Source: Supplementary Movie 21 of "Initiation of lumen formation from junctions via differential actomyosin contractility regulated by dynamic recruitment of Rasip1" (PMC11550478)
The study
The authors use fluorescent reporters, photoconversion, drugs and optogenetics in living zebrafish embryos to study how endothelial cells of the dorsal longitudinal anastomotic vessel (DLAV) set up separate junctional and apical (lumen-facing) compartments, and what the protein Rasip1, a regulator of Rho GTPases, does there.

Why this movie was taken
It is part of a set of experiments on what controls where Rasip1 is located. The embryo is a krit1 mutant; Krit1 and Rasip1 bind different sites on the transmembrane protein Heg1. Green is Cdh5-Venus (VE-cadherin), marking endothelial cell-cell junctions; magenta is Rasip1-Scarlet-I. Three stacked panels: merge (top), Cdh5 alone (middle), Rasip1 alone (bottom). The area enclosed by a junctional ring is the apical compartment. Live confocal imaging of an anaesthetised embryo, mounted at about 30-32 h post-fertilisation. The printed clock runs from 00:00 to 60:27, apparently min:s, with frames roughly 30 s apart (estimated). No scale bar is visible.

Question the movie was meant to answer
In a krit1 mutant, where is Rasip1 relative to the Cdh5-marked junctions and the area they enclose, and does its distribution change over time?

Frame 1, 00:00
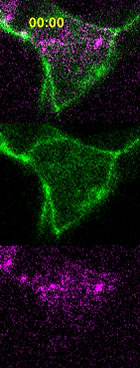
Endothelial cells of the DLAV are joining into a vessel here. When sprouts meet, VE-cadherin (Cdh5) builds a contact patch that normally opens into a ring, and the membrane inside becomes apical, ready to line a lumen. Rasip1 restrains Rho-driven actomyosin contractility in other endothelial settings, and the study asks how it reaches this membrane. The transmembrane protein Heg1 binds both Krit1 and Rasip1 at separate sites, so the krit1 mutant tests whether Rasip1 can localise without Krit1.

At the start, the cells already have a large, closed Cdh5 ring, with junctions continuing from its upper corners toward neighbouring contacts. Along one flank the junction splits into two strands, perhaps a narrow overlap between cells or a second contact seen at another depth. Cdh5 is also weakly present inside the ring, possibly as a non-junctional membrane or internal pool.

Rasip1 lies mostly within the enclosed apical area rather than tracing the ring, so loss of Krit1 has not abolished its apical enrichment. It is uneven, however: a diffuse haze with brighter clusters fills the upper half, while the narrow lower end has little. Some Rasip1 also overlaps the thick junction at the upper left and lies beyond it, probably in an adjoining apical patch. The signal is noisy, so single specks carry little weight.

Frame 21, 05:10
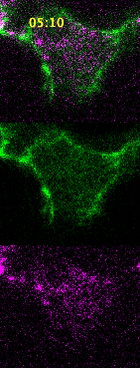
The endothelial cells show no clear remodelling in these five minutes, and Rasip1 stays in the apical area. The pointed Cdh5 tip weakens and is gone by about 03:06, leaving two flanks that end bluntly, and the paired strands on the left flank shorten. However, Cdh5 over the whole field falls steadily by about 14% as its outlines blur, and Rasip1 falls by about 12%. A slow shift in imaged depth therefore explains the loss of the tip better than an opening junction.

The bright Rasip1 cluster near the right flank is lost by 01:02, whereas clusters on the left persist longer and end close to the junction. The first cluster may have dispersed or simply left the imaged depth, so its loss is weak evidence for a mobile pool. The haze between the clusters becomes more even but does not extend further toward the tip, where Rasip1 remains low. Without Krit1, Rasip1 is still retained apically here, with some signal at or beside the left junctions.

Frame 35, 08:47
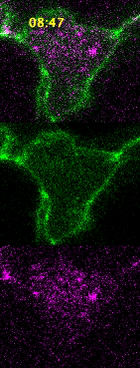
The endothelial cells keep a closed ring here, with Rasip1 still inside it. Between 05:10 and 05:41 the pointed Cdh5 tip and the full paired strands on the left flank reappear together, both markers brighten by more than a tenth, and the tip and strands then persist. A junction is unlikely to rebuild that completely in 30 seconds, so the cells have come back into the imaged depth with their contacts intact.

The bright Rasip1 cluster near the right flank returns in the same step, so its earlier loss was probably also a matter of depth. It now lasts about three minutes, moving only slightly and staying inside the junction, perhaps as a vesicle or membrane-associated assembly. Diffuse Rasip1 remains strongest in the broad upper region and sparse toward the tip.

Meanwhile the upper-left junction rounds from a peak into a dome, while the Cdh5 patch at the right corner compacts, probably slow junctional rearrangement. Rasip1 keeps its apical enrichment without Krit1 throughout.

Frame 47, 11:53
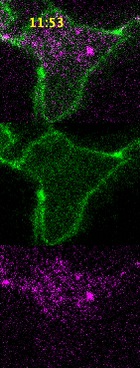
The endothelial cells keep their ring closed and hold Rasip1 inside it without Krit1. The bright Rasip1 cluster near the right flank has now lasted just over six minutes since it reappeared. It keeps its place relative to the junction as the ring shifts slightly, so it is probably a stable membrane-associated or vesicular assembly. Clusters nearer the left side are fainter and less steady, and a central one seen around 09:49 is soon lost in the haze, perhaps reflecting a more mobile pool. The narrow lower end remains poor in Rasip1.

Rasip1 also lies along the thin Cdh5 contacts beyond both upper corners, so it is not exclusively apical. These could be true junctional pools or apical slivers too narrow to resolve.

The upper-left junction, which I read as slowly rounding into a dome, comes back to a peak. Because it sharpens together with the left flank and right corner between 11:22 and 11:53, a focus shift may contribute, alongside reversible junctional movement.

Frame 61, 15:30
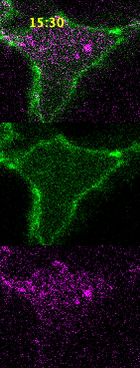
The endothelial cells are reshaping the ring modestly while Rasip1 stays inside it. The right flank bends inward visibly from about 13:26, and the lower arm narrows by roughly a tenth or more compared with 07:00-09:00, beyond the slight drift of the whole ring. In other krit1 mutant DLAV junctions, myosin enrichment and rhythmic constrictions are missing (PMC11564304), so pressure from neighbouring cells or cell rearrangement may be a better explanation than junctional pulling.

The long-lived Rasip1 cluster near the right flank persists, and a smaller companion beside it, hinted at earlier, becomes distinct and can be followed to 15:30. The two stay close without merging, which strengthens the case for fairly stable membrane-associated or vesicular assemblies, probably within one local domain.

The clearest change is at the left corner. By 14:59 the junctions there form a flatter, tapering corner, and the Rasip1 spot on the neighbouring contact gives way to a streak running into the apical haze. The apical compartment may be extending along this contact, though a shift in depth could reveal the same continuity. A faint Rasip1 arc also lines the inside of the upper peak. Krit1 is thus dispensable for apical retention so far.

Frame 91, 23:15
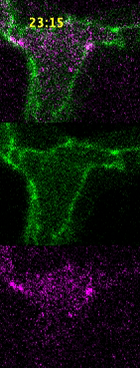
The endothelial cells are reshaping the apical compartment from a broad triangle into a T. The right flank moves steadily inward at the level of the Rasip1 cluster and, from about 20:40, bends sharply, leaving a narrow extension toward the right node between two nearly parallel Cdh5 junctions. The upper border flattens, while the lower arm keeps about the same width and its tip is no longer visible, probably because it has moved past the field. This gradual change suggests redistribution of the apical area or pressure from neighbours; vessel rotation could contribute.

The long-lived Rasip1 cluster barely moves while the right junction closes in, so from 22:44 it overlaps Cdh5 at the new bend. It therefore probably meets the junction passively, without directed recruitment, although a role at the bend is possible. Its companion is last distinct at 22:13, so my claim that they stay separate no longer holds; merging is unproven.

At the left corner, the streak I read as possible apical extension gives way to compact Rasip1 spots along Cdh5. Diffuse Rasip1 remains apical without Krit1, with these junction-associated foci now more prominent.

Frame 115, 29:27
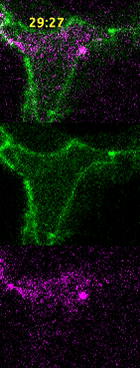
The endothelial cells keep deepening the T shape, while Rasip1 stays concentrated in its crossbar. The upper junction, nearly flat at 23:15, sags inward on its left half and leaves a peak to the right, while the sharp right bend relaxes into a smooth curve. A rounded region with faint Cdh5 haze and almost no Rasip1 fills the hollow above the sag, so the body of a neighbouring cell may be pressing on the border. Beyond the right bend, the blunt extension tapers toward the dense Cdh5 node.

The long-lived Rasip1 cluster does not keep a fixed place on the junction. It overlaps Cdh5 at the bend until 24:17, lies just on the outer side of the junction from 24:48 to 25:50, and overlaps it again from 26:52 to 29:27. The junction thus sweeps past a nearly stationary cluster, which fits an assembly inside a cell or at another depth better than one attached to the junction.

Small foci in the lower arm fade after about 24:17. The arm holds only about a sixth of the crossbar's Rasip1 although its Cdh5 haze is nearly three quarters as strong, so less cell material at this depth does not fully explain the difference. At the left corner, Rasip1 persists along the lower contact and joins the apical haze. Retention without Krit1 continues.

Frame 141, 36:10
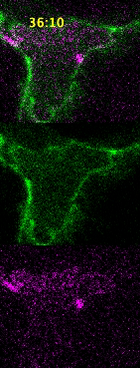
The endothelial cells reopen the right end of the apical compartment, and Rasip1 occupies it without Krit1. The tapered extension becomes blunt by 32:33, when a short Cdh5 segment joins the dense node to the lower junction, and it roughly doubles in height. Rasip1 haze now reaches almost to that segment, at first nearly as strong as in the crossbar, so Rasip1 probably follows the apical membrane as junctions move apart, though a depth shift could also reveal this end. The sag in the upper border flattens, again showing that these shape changes are reversible.

The long-lived Rasip1 cluster moves and changes form. It is elongated at 31:00-31:31 and lies at or just inside the flank. At 33:35 two dimmer foci lie just inside the bend; by 34:06 a single compact cluster is back on the lower side of the bend, and it is on the right flank of the arm at 36:10. It may have split briefly and re-formed while shifting downward, or one focus may have replaced the other.

Rasip1 remains strong at the left corner's lower contact. The arm stays poor in Rasip1, although curved Cdh5 now closes its lower end.

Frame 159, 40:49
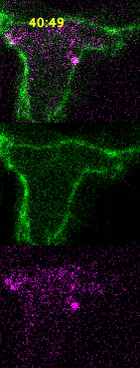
The endothelial cells keep Rasip1 in the apical compartment while sharpening the junctions around it. The smooth right flank becomes a distinct shoulder by 38:14, with a flat Cdh5 shelf running toward the dense node. At the left corner, the small Cdh5 loop between the upper and lower contacts gives way to a cleaner upper border meeting the junctional node, partly as this corner drifts to the edge of the field. Cell rearrangement could reshape both, and a depth change could also simplify the outline. The cup closing the lower arm reaches the edge of the field.

The bright Rasip1 cluster stays just below the shoulder. It touches the flank, lies slightly inside it around 38:45-39:47, and overlaps Cdh5 again at 40:18-40:49. Part of its shift matches the drift of the whole vessel, so firm attachment to the junction is not shown. Rasip1 at the left contact alternates between streak and compact foci, so that pool changes shape without disappearing.

From about 37:00 a faint line of Rasip1 also begins to show along the left flank of the lower arm, where earlier it was no brighter than the arm's interior. Diffuse Rasip1 weakens toward the right end, so the spread I described there was not sustained.

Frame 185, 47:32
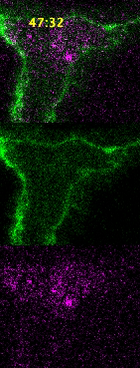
The endothelial cells keep Rasip1 apical, its brightest cluster leaves the right junction, and Rasip1 now lines the left junction of the lower arm. Until 43:24 the cluster sits on Cdh5 just below the shoulder. It dims at 43:55, stretches along the bend at 44:57, and from 45:28 lies compact, just inside the flank, where it remains at 47:32. The assembly may detach or the junction may move away from it; Cdh5 on this flank also weakens, so a depth shift could contribute.

The new Rasip1 line follows the inner, apical side of the left Cdh5 flank and is clearer than before 40:00, while Cdh5 there does not brighten and the right flank shows no such line. Rasip1 can therefore gather beside a junction without Krit1, although a narrow apical strip between overlapping strands could look the same. In contrast, the streak at the left corner fades after about 44:57, while a small focus inside the apical area stays recognisable from 42:53 onward. Part of that contact is drifting out of the field.

A short Cdh5 spur projects outward from the right flank at 41:51-42:22, perhaps a transient protrusion. The shoulder softens and the upper border dips left of its peak. Diffuse Rasip1 stays in the broad upper compartment and the arm's interior remains poor in it.

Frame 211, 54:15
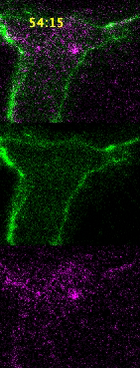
The endothelial cells widen the apical compartment's lower arm by about a tenth as its flanking junctions move apart and the right shoulder opens outward. Cell rearrangement or added apical membrane could do this, though vessel tilt may contribute. Thin Cdh5 spurs project outward from the right flank, longest at 49:05-50:07 and short by 51:40, and are gone by 54:15, perhaps transient membrane protrusions.

The bright Rasip1 cluster dims at 48:34, then is compact and higher by 49:36. Because a second focus lies above it at 48:03 and a smaller one below it at 49:36, this may not be the same assembly. It stays near there, briefly elongating, clearly inside the apical area as the junction recedes. A smaller focus beside it at 53:13 is not reliably the one further left at 54:15.

Rasip1 strengthens along the inner side of the arm's left Cdh5 junction, where it is now several times brighter above background than in the arm's interior, while the right flank still lacks it. Around 53:00-54:15 it also marks the Cdh5 contact beyond the right node and the left corner more clearly, although depth may affect these. The apical haze in the crossbar is fainter than in the first minutes, probably partly from bleaching, so the brightening on the left flank runs against that trend. Krit1 loss prevents neither apical nor junction-associated Rasip1.

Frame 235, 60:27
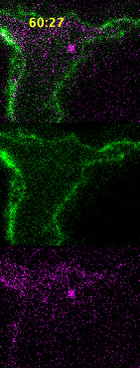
The endothelial cells pinch the lower arm of the apical compartment while the crossbar keeps its Rasip1. From about 56:19 the right Cdh5 junction bows inward and then flares out again below, forming a waist that persists to 60:27. The widening I described was therefore at least partly reversible. The left flank splits into two strands, as it did early in the movie. Cell rearrangement and a narrow cell overlap could explain these changes, though tilt of the vessel could also separate the strands.

The bright Rasip1 cluster stays compact inside the apical area, clear of the junction. A smaller focus lies below it from 56:50 to 59:25, then is lost, probably by dispersing or leaving the imaged depth. Rasip1 on the contact beyond the right node fades, while it persists as a faint line along the inner side of the left flank, with some at the left corner.

Over the hour, then, Rasip1 stays enriched, unevenly, in the apical compartment without Krit1, while its haze dims and a junction-associated line appears along one flank. The dimming probably includes bleaching, but bleaching cannot produce the new line.

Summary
Endothelial cells of the DLAV join through VE-cadherin (Cdh5) junctions that enclose an apical, lumen-facing compartment. Rasip1, known elsewhere to restrain Rho-driven contractility, can bind Heg1 at a site separate from Krit1's. In this krit1 mutant, the cells begin with a large, roughly triangular junctional ring whose broad upper part contains Rasip1 haze and clusters (00:00). The blurring before 05:41 is a depth shift. The right flank then bends inward from about 13:26, making a T shape by 23:15 to 29:27. The cells develop a shoulder by 38:14, widen the lower arm towards 54:15 and form a waist by 60:27, while the arm's lower end leaves view. Cell rearrangement, pressure from neighbours, vessel tilt and depth shifts could all contribute; other krit1 mutant DLAV junctions lack myosin enrichment and rhythmic constrictions (PMC11564304), so junctional tension is not an obvious cause. Rasip1 stays mainly in the upper apical area, with only about a fifth as much in the arm. From about 37:00 it also lines the inner side of the arm's left junction, more clearly after 46:00. A bright cluster, perhaps one persistent assembly, lies inside the right flank early, meets the junction from 22:44, lies just outside it at 24:48-25:50, lies on or near it until about 44:26, and is inside again from 45:28.

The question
Partly answered. In this krit1 mutant vessel, Rasip1 is enriched inside the area enclosed by Cdh5 throughout the hour, as 00:00, 11:53, 29:27, 40:49 and 60:27 show, and Krit1 is not strictly required for that. This agrees with fixed krit1 mutant embryos (PMC11564304), and the study's wild-type Rasip1 movie also shows haze and clusters inside the ring. The distribution does change modestly. Rasip1 overlaps junctions at the left corner (29:27, 40:49), and a line absent before about 31:00 builds up along one flank without a matching rise in Cdh5. The apical haze in the crossbar meanwhile fades by about half after 05:00, probably partly through bleaching. There is no wholesale move to junctions. Knockdown of ccm1 or heg1 was reported to delocalise Rasip1 from junctions (PMC8380458); here some junction-associated Rasip1 forms without Krit1. One vessel cannot show whether levels are altered, or whether Heg1 retains Rasip1.

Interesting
1. One bright Rasip1 cluster recurs near the right flank for the hour, and the junction sweeps past it and back. That argues against firm junctional attachment and fits a vesicle or assembly inside a cell or at another depth. Its recurrence is fairly certain; continuous identity is less so, because it splits or reshapes near 33:35 and 48:03. Faster volumetric imaging with endosomal and apical markers, plus photobleaching, would test this.

2. Rasip1 favours the broad compartment over the lower arm, although Cdh5 haze in the arm is about three quarters as strong, so less cell material at this depth is not the whole reason. The enclosed membrane may contain distinct domains, or the cells may express different amounts. The wild-type movie shows a milder difference in one vessel. Imaging Rasip1 with Podocalyxin and a membrane marker in full volumes would help.

3. Rasip1 gathers late along the left flank, beside Cdh5 and not along the right flank. In wild-type embryos Rasip1 moves to constricting junctions (PMC11564304), but this flank is not visibly constricting. It could be real recruitment or a narrow apical strip between overlapping cells; I am confident of the signal and unsure of its cause. Myosin imaging and mosaic membrane labelling, compared with wild-type siblings, would test it.

